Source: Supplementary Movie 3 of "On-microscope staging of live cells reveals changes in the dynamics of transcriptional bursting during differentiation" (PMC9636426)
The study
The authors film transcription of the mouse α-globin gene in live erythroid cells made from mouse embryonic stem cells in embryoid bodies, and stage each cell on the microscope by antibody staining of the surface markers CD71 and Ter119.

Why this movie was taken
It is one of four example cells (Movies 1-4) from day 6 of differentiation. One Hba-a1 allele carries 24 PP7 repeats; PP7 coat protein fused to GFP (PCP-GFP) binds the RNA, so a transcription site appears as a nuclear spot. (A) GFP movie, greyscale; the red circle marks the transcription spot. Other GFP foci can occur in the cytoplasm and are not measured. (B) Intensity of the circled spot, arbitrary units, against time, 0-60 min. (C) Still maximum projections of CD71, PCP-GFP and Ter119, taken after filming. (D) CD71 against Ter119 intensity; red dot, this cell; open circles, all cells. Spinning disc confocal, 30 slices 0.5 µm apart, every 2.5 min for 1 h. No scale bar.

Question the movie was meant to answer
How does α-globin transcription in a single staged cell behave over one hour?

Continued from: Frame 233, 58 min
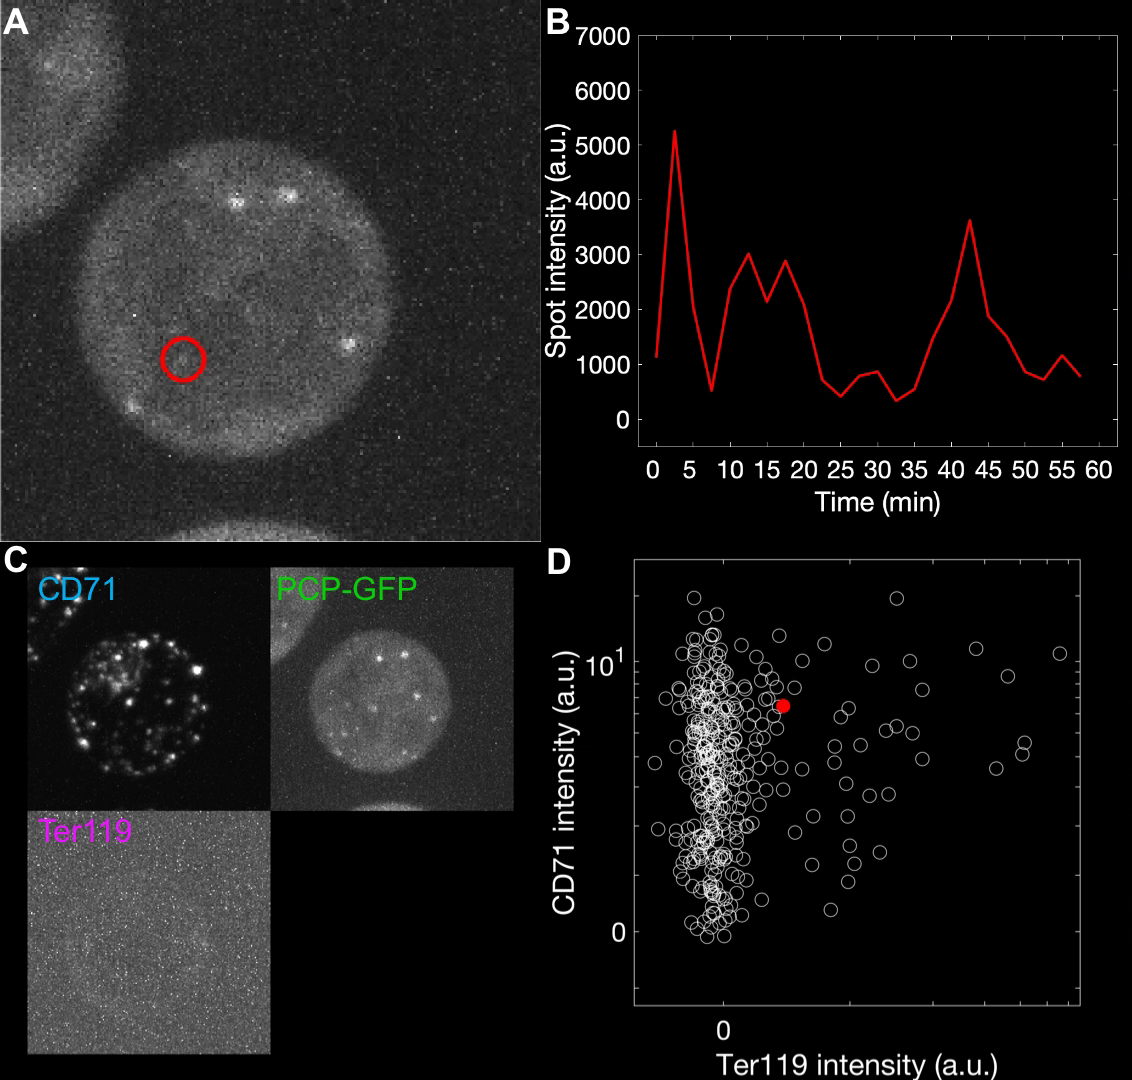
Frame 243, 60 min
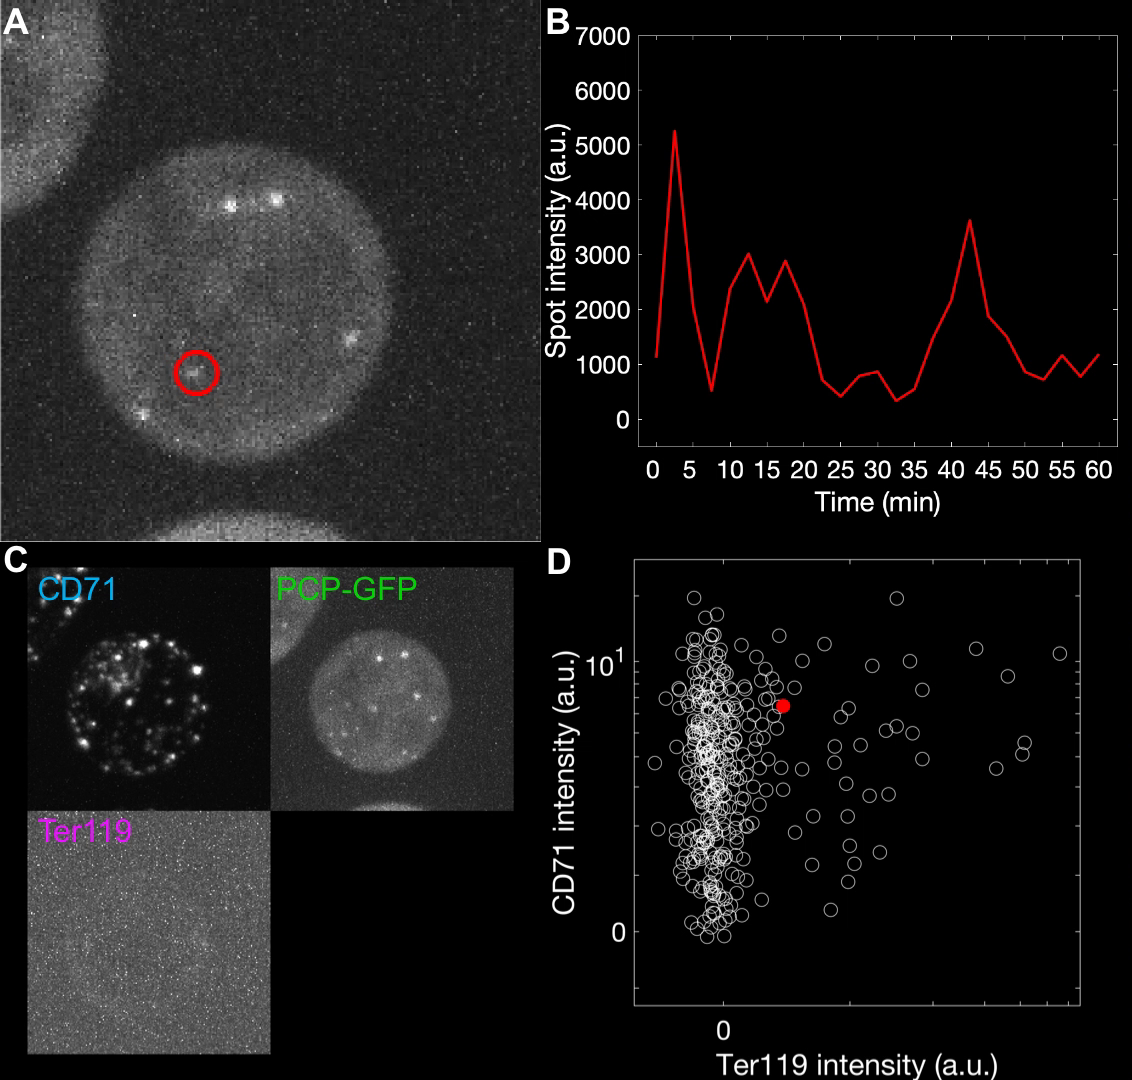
The α-globin allele ends the hour weakly active. Nascent RNA rises from about 780 to 1,180 units, matching the small rise at 55 min, and the barely visible speck becomes a distinct focus again. Two such rises 5 min apart make "isolated" too strong a word for the 55 min signal: since 50 min the gene has probably been started by a few polymerases at a time, without the repeated loading that builds a pulse. Measurement variation remains possible, and the nearest edge focus brightens too, so better focus on that side may contribute. Whether a fourth pulse is beginning cannot be told.

The gene and all the bright foci shift in one rotational sense, so the cell probably turned; the gene's larger shift (about 12° against 4-7°) may only reflect how hard the previous faint speck was to locate.

Over the hour, this CD71-high, Ter119-low cell fired three pulses, peaking near 5,200, 3,000 and 3,600, separated by pauses of one and six low samples, the last of the six already showing a returning focus. That supports irregular, reversible bursting over steady output, but one cell cannot show how bursting changes with maturation.

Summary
This immature erythroid cell, rich in CD71 and only slightly Ter119-positive, transcribes α-globin from its tagged allele in irregular pulses. PCP-GFP binds PP7 hairpins on nascent RNA, so spot brightness reflects the balance between polymerase initiation and transcript release. In other work, GATA1, TAL1, KLF1 and distant enhancers drive this promoter.

Signal rose from about 1,100 to 5,200 units by 2.5 min and collapsed to 520 by 7.5 min, suggesting that transcripts leave within minutes, in line with the roughly 2 min they stay at the 3' end of a human β-globin reporter (PMC4210818). A second pulse held 2,100-3,000 from 10 to 20 min, which requires repeated initiation. The allele then stayed below 1,000 from 22.5 to 35 min, with no visible focus at 25 and 32.5 min; a focus was back by 35 min. A third pulse climbed more slowly to 3,600 at 42.5 min and declined to 870 by 50 min. The last 10 min stayed weak, at 700-1,200. The nucleoplasm did not dim over the hour and peripheral foci persisted through several of the declines, so bleaching or general focus loss is unlikely to explain them.

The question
Over this hour α-globin transcription is discontinuous: three unequal pulses are separated by reversible lows, one short and one about 10-12.5 min long. The movie answers this clearly for one cell. The trace at 2.5, 7.5, 10-20, 22.5-35 and 42.5 min shows it, and the 15 and 30 min images show the same site bright and then faint.

The answer is partial for mechanism. Sampling every 2.5 min hides exact onsets and individual starts, and initiation cannot be fully separated from release. Because staging came from a single measurement after filming, the movie cannot say how bursting changes as cells mature; that needs many staged cells.

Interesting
1. The low state may be leaky. Weak foci at 27.5-30 and 50-60 min exceed the emptiest readings (330-420), perhaps from occasional initiation. Empty sites in other cells of the study read about zero, so unbound PCP-GFP is unlikely to account for them, but measurement variation of a couple of hundred units could account for part. Confidence is low to moderate. Faster imaging calibrated to single RNAs, with an initiation inhibitor such as triptolide, could separate new starts from slow release.

2. Pulses differ in shape. The first surged within one sample and the third built over about 10 min, perhaps because initiation rate varies within active periods and a simple on-off promoter is insufficient. The shapes differ clearly, but the cause is uncertain. Fitting many traces, and co-imaging enhancer position or transcription factor binding, would test this.

3. Peripheral foci last while the gene's signal cycles; one neighbouring pair is visible in every sample from 17.5 to 60 min. They could be RNA granules or PCP-GFP aggregates, and they do not obviously match CD71 puncta. Persistence is fairly certain, identity is not. Filming PCP-GFP cells without PP7, plus RNA FISH and granule or lysosome markers, would distinguish these.

